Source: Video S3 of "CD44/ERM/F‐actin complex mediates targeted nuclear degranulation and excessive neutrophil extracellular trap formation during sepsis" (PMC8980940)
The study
The authors isolate neutrophils from blood, stimulate them with PMA, a chemical commonly used to induce NETs (extracellular webs of DNA carrying granule proteins), and study what happens to the nucleus, granules and actin cytoskeleton.

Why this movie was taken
It follows living PMA-stimulated neutrophils by fluorescence microscopy. Nuclei are blue (DAPI), F-actin is red and cell membrane is green; the live dyes for actin and membrane are not clearly stated for this movie. Single merged view, several cells. The legend for Movies S2-4 says continuous filming for 90 min; whether each file covers all of it, the frame interval and the time of PMA addition are not stated. Live cells were kept at 37°C and 5% CO2. No clock or scale bar is visible.

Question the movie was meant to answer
What happens over time to the nucleus, F-actin and cell membrane of neutrophils after PMA, and how do any changes relate to one another in time?

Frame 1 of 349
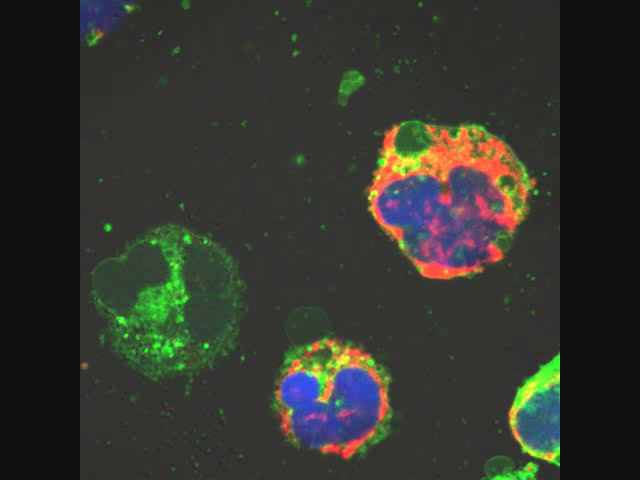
Neutrophils are short-lived blood phagocytes whose nucleus is normally split into condensed lobes, with granules in the cytoplasm and a cortical F-actin network that supports shape and crawling. PMA bypasses surface receptors and activates protein kinase C. In other work this drives an NADPH oxidase burst; released granule elastase degrades F-actin and then moves to the nucleus [PMC4471680], where PAD4 can add to chromatin loosening, and swelling chromatin finally breaks the plasma membrane [PMC6138659]. The movie tests the order of these steps.

These cells are already well into the response. The paper's preceding film of the same field ends on almost this scene, and in it both DAPI-bright nuclei had already swollen. DAPI now fills broad, joined lobes, so decondensation is probably under way, but no DNA has spilled out. F-actin is still abundant around these nuclei; patches over the larger one could be cytoplasm in folds or above it, or true nuclear signal. Membrane dye outlines vacuoles or blebs and small shed vesicles, and the cells are rounded, without a clear leading edge.

A neighbouring cell shows membrane-dye-rich granular material around lobed spaces, probably its nucleus, with almost no DAPI or F-actin signal. In the preceding film its smooth, ballooned surface collapsed abruptly, about 50 video frames before this movie starts. It has therefore probably already lost a sealed plasma membrane, and its weak DAPI is not good evidence that it excludes the dye.

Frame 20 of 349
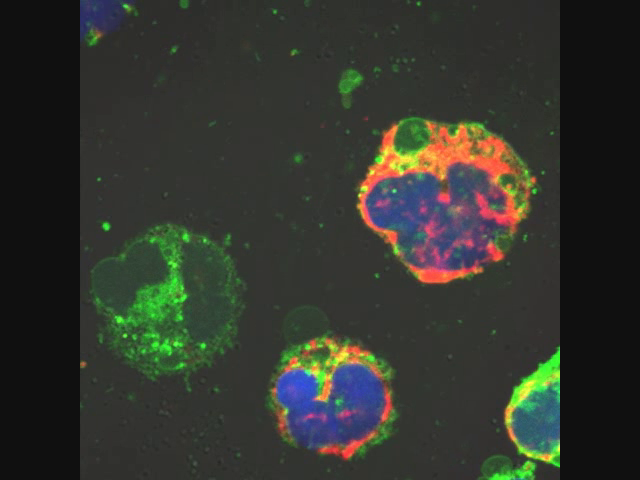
The nuclei of the two best-labelled cells keep enlarging while F-actin persists around them, so swelling does not require complete actin loss. In the larger cell the DAPI-filled area grows by roughly a sixth, mostly on the side of the rounded lobe, and the cell margin moves out with it; the smaller cell's nucleus also widens, by about a tenth. The unstained neighbour keeps its size, which argues against a simple change in magnification.

Loosening chromatin could be pushing outward, as proposed in other NET studies, but water entry through a leaky membrane or cell flattening would also enlarge a single optical section. DAPI still ends sharply at the lobe edges, so no DNA release is visible. The F-actin-dye patches over the larger nucleus keep much the same pattern as it widens, which fits cytoplasm held in folds or against the nuclear surface, without excluding signal inside. Membrane-lined vacuoles also persist, with no visible rupture.

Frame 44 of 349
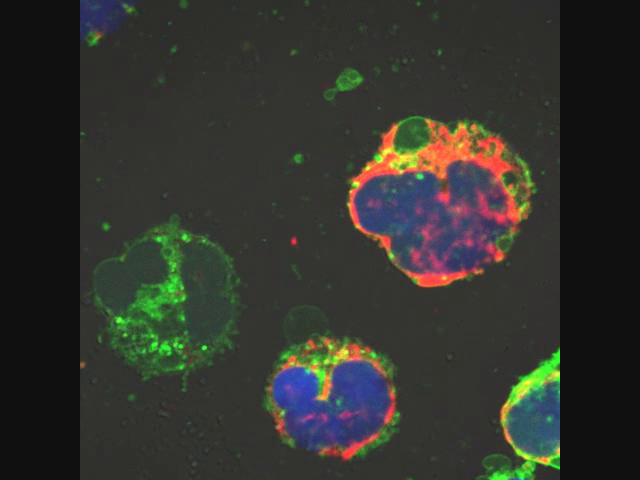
Nuclear swelling continues in the larger DAPI-labelled cell, and it is still local. The rounded lobe pushes steadily outward, carrying the overlying F-actin rim and plasma membrane with it, while the opposite side of the cell barely moves. The nucleus presses almost directly against the cortex there, so the cortex must be stretching or remodelling. It has not broken, and F-actin remains a continuous band around the lobe. The smaller cell and the partly visible cell at the edge of the field also widen slightly, whereas the unstained neighbour does not.

DAPI in the larger nucleus looks somewhat paler and more even. This fits chromatin spreading through a larger volume, though bleaching or a focus shift could contribute. The F-actin-dye patches over this nucleus soften, most clearly in the growing lobe, perhaps because swelling flattens folds that held cytoplasm; actin loss is not established. The cleft between lobes persists in both cells, and DAPI stays sharply confined, so decondensation, if under way, precedes any visible envelope rupture.

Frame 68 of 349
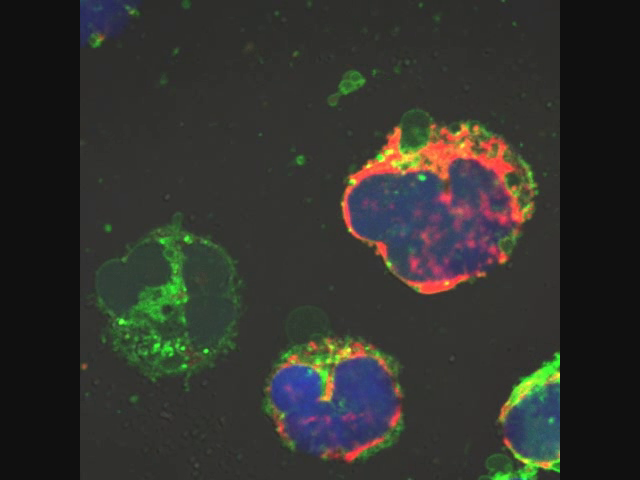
The larger cell's nucleus keeps swelling gradually, and the cell surface yields with it. The rounded lobe and the lobe at the base both push farther out, yet F-actin still forms a band around them, so expansion continues with the cortex in place. DAPI pales in both labelled nuclei, including by about a fifth in the larger cell's rounded lobe. In each nucleus the fall is nearly matched by its growing area, so summed DAPI over the section has stayed about constant since the start. That is what dilution of a fixed amount of DNA in an enlarging nucleus predicts, and it leaves little room for bleaching as the main cause, though one optical section cannot prove it.

On the cytoplasmic side, the large membrane-lined compartment now bulges beyond the F-actin rim, in one abrupt step late in the interval. It looks more like a bleb than the enclosed vacuole it first resembled: internal pressure is probably pushing membrane through a weak point in the cortex. It has not visibly burst.

The smaller cell and its nucleus widen mainly on one side, with the cleft intact. The unstained neighbour stays the same size. No DNA escapes.

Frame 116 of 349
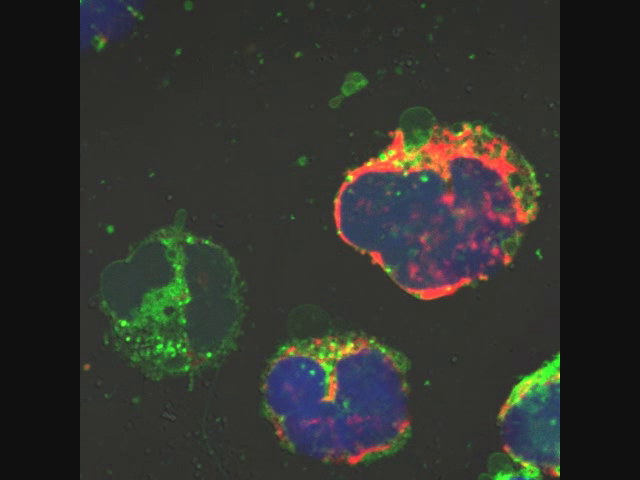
Nuclear swelling goes on at a slow, steady pace, and the larger nucleus is losing its lobed outline. Its rounded lobe and base keep advancing, and the indentation between them becomes shallower, as expected if loosening chromatin or water entry is filling out the nucleus. The rounded lobe began as the brightest DAPI region and has now paled to about the level of the opposite side, so chromatin density is evening out across the nucleus, probably because the lobe that expands most is diluted most. The cleft facing the cytoplasm persists, perhaps held by the dense F-actin still there.

The smaller cell follows, its nucleus gaining about a fifth in area. Its F-actin rim looks patchier, especially along the expanding side, which could mean early cortical disassembly or simply stretching. Its DAPI also keeps paling roughly in proportion to its growth, as in the larger cell, so dilution remains the simplest explanation for both.

The larger cell's bleb stays intact, and DAPI remains confined in both labelled cells: their nuclear expansion still precedes any visible rupture. The unstained neighbour shifts slightly without growing, but faint DAPI in its nuclear lobes has been rising slowly, the opposite of bleaching.

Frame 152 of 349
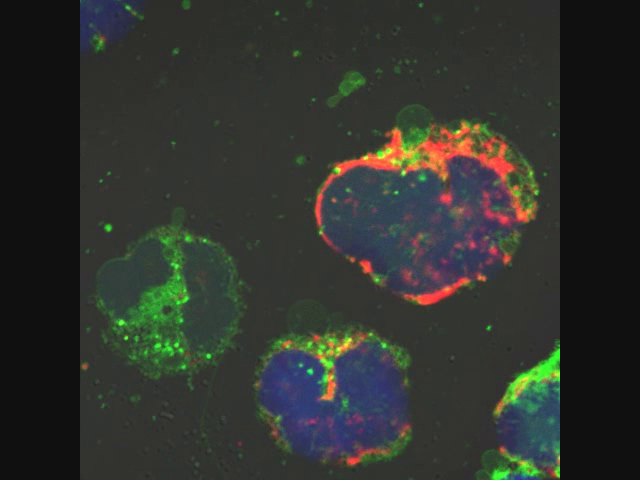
The larger cell's nuclear swelling speeds up in the second half of this interval, as the rounded lobe surges outward and nearly erases the indentation between it and the base. The cytoplasmic side barely moves, so the cell is still yielding mainly where the nucleus meets a thin cortex. There F-actin thins to a narrow band and becomes faint and broken toward the former indentation, while the dense network at the opposite cleft persists. The cortex is therefore probably weakening locally, by stretching or disassembly, either of which could let the lobe advance faster.

DAPI in the surging lobe falls by about a quarter and is now paler than on the opposite side, while the membrane-dye haze over the lobe stays about level. The haze therefore stands out only by contrast and gives no evidence that membrane is entering the nucleus. A darker patch without that haze appears late beside the former indentation, where the lobe has just unfolded; it may be a part of the nucleus not overlain by membrane.

The smaller cell widens modestly with its cleft intact. Neither cell visibly releases DNA.

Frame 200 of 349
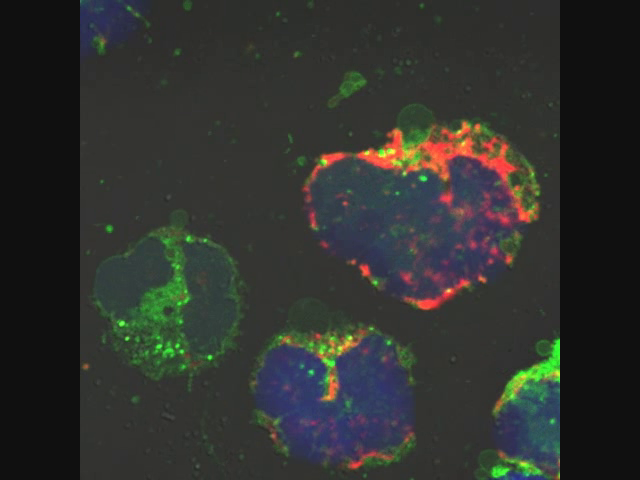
The larger cell's actin cortex is now breaking up over the swelling nucleus. The rounded lobe advances mainly in the first half of this interval, then slows. Its F-actin rim, an almost continuous band at the start, develops gaps and ends as separate segments and beads. The gaps widen as the lobe pushes out, so stretching probably contributes, though enzymatic disassembly could do the same. F-actin stays dense at the cytoplasmic cleft and at the base, so its loss is local and follows much of the swelling rather than preceding it.

Beside the former indentation, DAPI-labelled material now meets the cell edge with little F-actin between. The patch there with little membrane-dye haze persists, so it was not a brief focus flicker, but its cause is unresolved. DAPI remains confined and the bleb intact: the cell surface still holds without a complete actin rim.

The smaller cell widens slightly and its lateral rim thins, while its cleft persists. A small membrane-lined vesicle or bleb appears late at the partly visible cell.

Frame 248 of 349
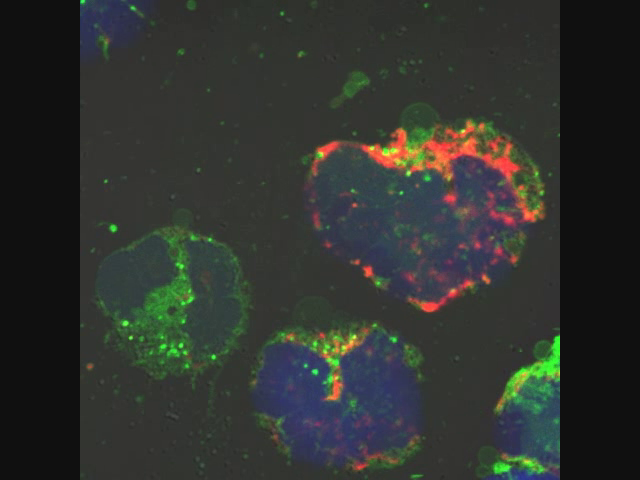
The larger cell's nuclear swelling has nearly stalled, while other cells carry the process forward. The smaller cell's nucleus gains about another tenth in area and widens mostly on one side, where softly edged DAPI signal now reaches past the remaining F-actin and membrane-dye segments. A fainter fringe appears outside the larger cell's lateral rim. Chromatin may be bulging through gaps in the cortex and surface membrane, the first sign in these two cells that containment is failing, although nucleus lying above or below the section could also blur these edges.

The neighbour with weak DAPI has also started to change: one of its nuclear lobes moves gradually outward, taking the thin membrane-dye-labelled rim with it.

The membrane-dye haze over the larger nucleus and over the partly visible cell's nucleus looks more prominent, mainly because DAPI beneath it pales; the haze itself has not strengthened consistently, so it does not show membrane mixing with chromatin. The larger cell's F-actin rim stays broken and the band over its rounded lobe grows fainter, while the dense network at its cleft persists, so actin loss is still local. No DNA cloud spreads far into the medium, and the larger cell's bleb stays intact.

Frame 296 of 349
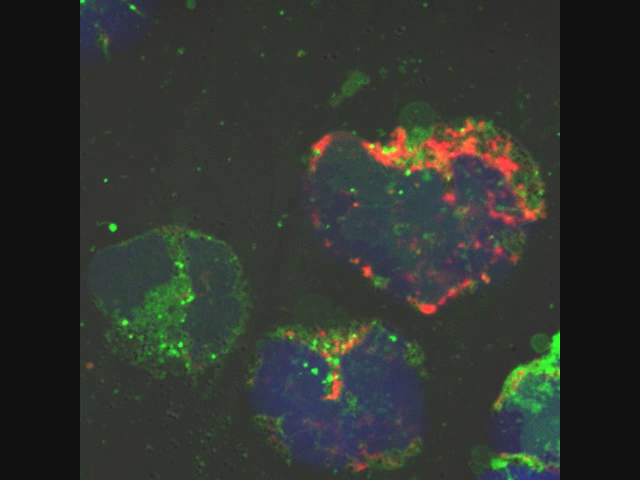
The neighbour with weak DAPI keeps swelling. One of its nuclear lobes pushes farther outward, taking the thin membrane-dye-labelled rim with it, while the opposite side stays put. Because this lobe swells in a cell with little F-actin, chromatin expansion or water entry is enough to move the rim without an actin cortex pushing or contracting; other work likewise finds that late chromatin swelling depends little on the actin cytoskeleton [PMC6138659].

In the larger cell, the rounded lobe bulges a little farther toward the cytoplasmic side. The F-actin band over that crest, already faint, opens late and leaves a separate patch at its shoulder. Stretching probably contributes here too, since the dense network at the cleft and the base segment remain.

The smaller cell widens slightly with its cleft intact, and soft DAPI signal still extends past its broken rim. In the last picture DAPI drops together in all labelled cells and fine detail softens, which points to focus or illumination; the stronger-looking haze and softer granules there should not be read as membrane mixing or granule dispersal. No large DNA cloud has formed outside any cell.

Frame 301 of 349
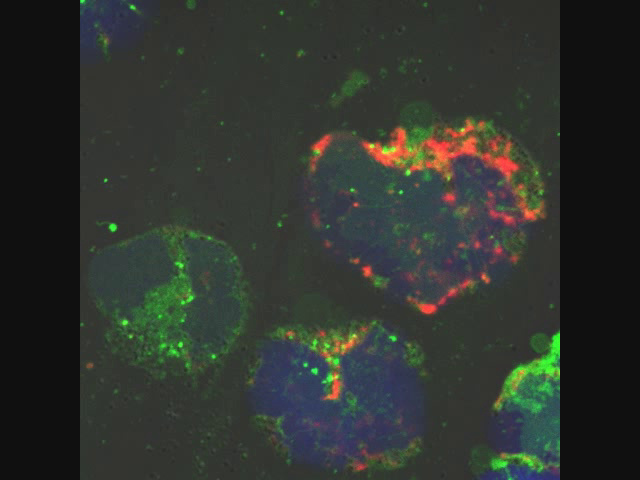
These frames add no new moment in the cells' lives: the file holds the same camera picture throughout this interval, so the apparent stillness says nothing about whether the membrane is resisting or swelling has paused. The picture can still be read as a single snapshot. The larger cell's rounded lobe sits at a gap in the F-actin rim without a visible DAPI plume through it, and the dense F-actin at the cleft and the base segment remain.

The membrane-dye haze over this nucleus ends at a fairly distinct, scalloped border, leaving DAPI-labelled zones along the edge without it. Free mixing through an open nuclear envelope should blur such a border, so membrane sheets lying above or below the nucleus, or dye binding to one chromatin region, are better candidates. The bleb is intact, and soft DAPI signal still extends past the smaller cell's broken rim.

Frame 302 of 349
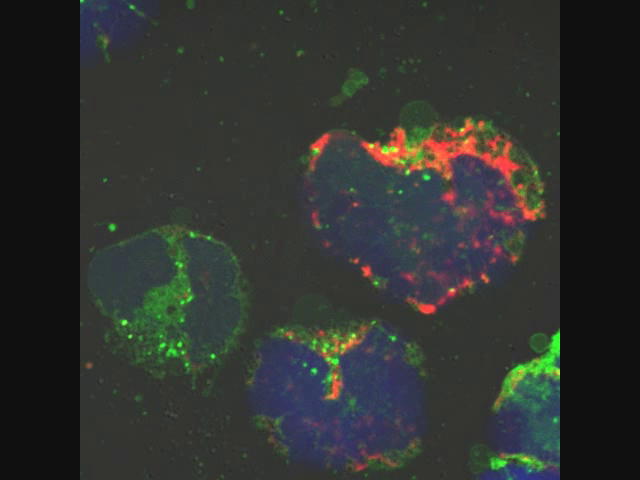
The cells themselves did not measurably advance across this step to the next camera picture, probably only about half a minute; what changed is mostly the optical section or illumination. DAPI brightens by roughly a tenth or more in several labelled cells at once, and vesicles, granules and bleb walls sharpen, which is too widespread for one shared biological event.

That shift is informative. The membrane-dye haze over the larger nucleus weakens in the same step and its scalloped border becomes less distinct, so part of the haze depended on focal plane. This favours membrane lying above or below the nucleus over membrane mixed into chromatin.

The larger cell's F-actin gap over the rounded lobe persists in the sharper view, as do the broken lateral rim and dense cleft network, making local cortical loss more credible. The bleb shows as an intact, thin-walled sphere. DAPI forms no large cloud outside the cells, although the smaller cell's soft-edged signal beyond its rim also persists, so defocus alone is a less likely cause of it.

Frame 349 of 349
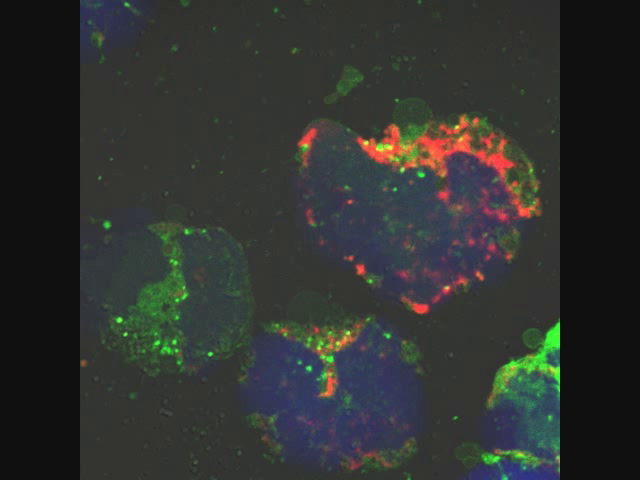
The weak-DAPI neighbour now opens and releases chromatin, the clearest release in this movie. Its nuclear lobe swells further; by about frame 320-326 faint DAPI-labelled material appears below the other lobe, and by 332 beside the cell on the swelling side. Between about 326 and 338 the thin membrane rim breaks up over the swelling lobe, the material spreads past the old margin, and the opposite lobe widens and softens. Its granules and the other cells stay fairly sharp, which argues against focus alone. The cloud stays close to the cell, without visible strands.

DAPI inside these lobes had risen gradually long before and shows no jump at the break, so the rim loss did not suddenly admit the dye. As this cell's smooth outer surface had already collapsed in the preceding film, the barrier failing here is probably the nuclear envelope with adhering membrane, rather than an intact plasma membrane.

The larger cell's rounded lobe pushes slightly farther through the cortical gap, with no plume. The smaller cell is not clearly intact: soft DAPI signal lies beyond its broken F-actin and membrane rim, so it may be releasing chromatin slowly. The neighbour, with little F-actin, is thus farthest along. Weak cortical actin may favour release, but its earlier surface collapse prevents a firm comparison.

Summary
PMA activates protein kinase C; other work links this to oxidant production, elastase degrading F-actin [PMC4471680], and chromatin swelling that ends in membrane rupture [PMC6138659]. The file holds 59 camera pictures, each repeated for about six frames, and is the middle of three consecutive films of one field. If these share the stated 90 min equally, this one covers about 30 min, or 5 s per frame. At frame 1, two DAPI-bright neutrophils have lobed nuclei, already swollen in the preceding film, inside F-actin-rich cytoplasm. By frame 200 both nuclei have roughly doubled in section area, while summed DAPI stays nearly constant, consistent with dilution of loosening chromatin rather than bleaching; water entry or flattening could contribute. The larger cell's cortex yields as a nearly continuous F-actin rim (frame 68), weakens by 152 and is broken by 200. Its swelling then nearly stalls, a gap opens over its rounded lobe by 296, and the nucleus pushes through by 349. From about 248, soft DAPI signal extends past the smaller cell's broken rim, so slow release is possible. Dense F-actin persists at both nuclear clefts. A weak-DAPI, low-F-actin neighbour, whose smooth surface had collapsed before this movie, swells at one lobe from about frame 200 and releases faint DAPI-labelled material between about 320 and 338.

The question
Partly. In the larger cell, nuclear swelling proceeds while cortical F-actin is nearly continuous (frames 1–68); rim breakage follows (152–200), and the gap over the rounded lobe comes later (by 296). Complete actin loss is therefore not required for swelling, but swelling began before this movie and subtle earlier disassembly cannot be excluded. Across the two films the neighbour gives the clearest membrane sequence: outer-surface collapse first, then further lobe swelling, then loss of the last rim with chromatin release. Its weak actin signal prevents following all three steps in one cell. The companion unstimulated film shows a cell keeping separate lobes and its shape, but it is one cell under different display conditions with lobes that brighten and widen somewhat; with PMA timing also unstated, causation is not established. A brief imaging change at 296–301 and single sections limit conclusions about the nuclear envelope.

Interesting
First, F-actin persists at the nuclear clefts while the rim over the swelling lobes fragments. The cleft network may be protected from disassembly or stretched less. The pattern is fairly certain, the cause is not; volumetric imaging of F-actin with nuclear-envelope and tension reporters, plus actin stabilisers or elastase inhibitors, could separate these.

Second, chromatin release in the low-F-actin neighbour comes in two stages: its surface collapses before this movie, yet its lobes stay bounded for nearly the whole of it. The second barrier is probably the nuclear envelope. Confidence is moderate, from one cell; a lamin or envelope marker with an impermeant DNA dye could test this.

Third, in both bright nuclei DAPI intensity falls as area grows, with the sum conserved within roughly 15% during the main swelling phase. This fits a fixed amount of DNA spreading out. Membrane-dye haze over the nuclei, by contrast, does not increase; it stands out because DAPI pales, and it drops when the image sharpens at frame 302, so overlying membrane is more likely than nuclear entry. Z-stacks could confirm both.

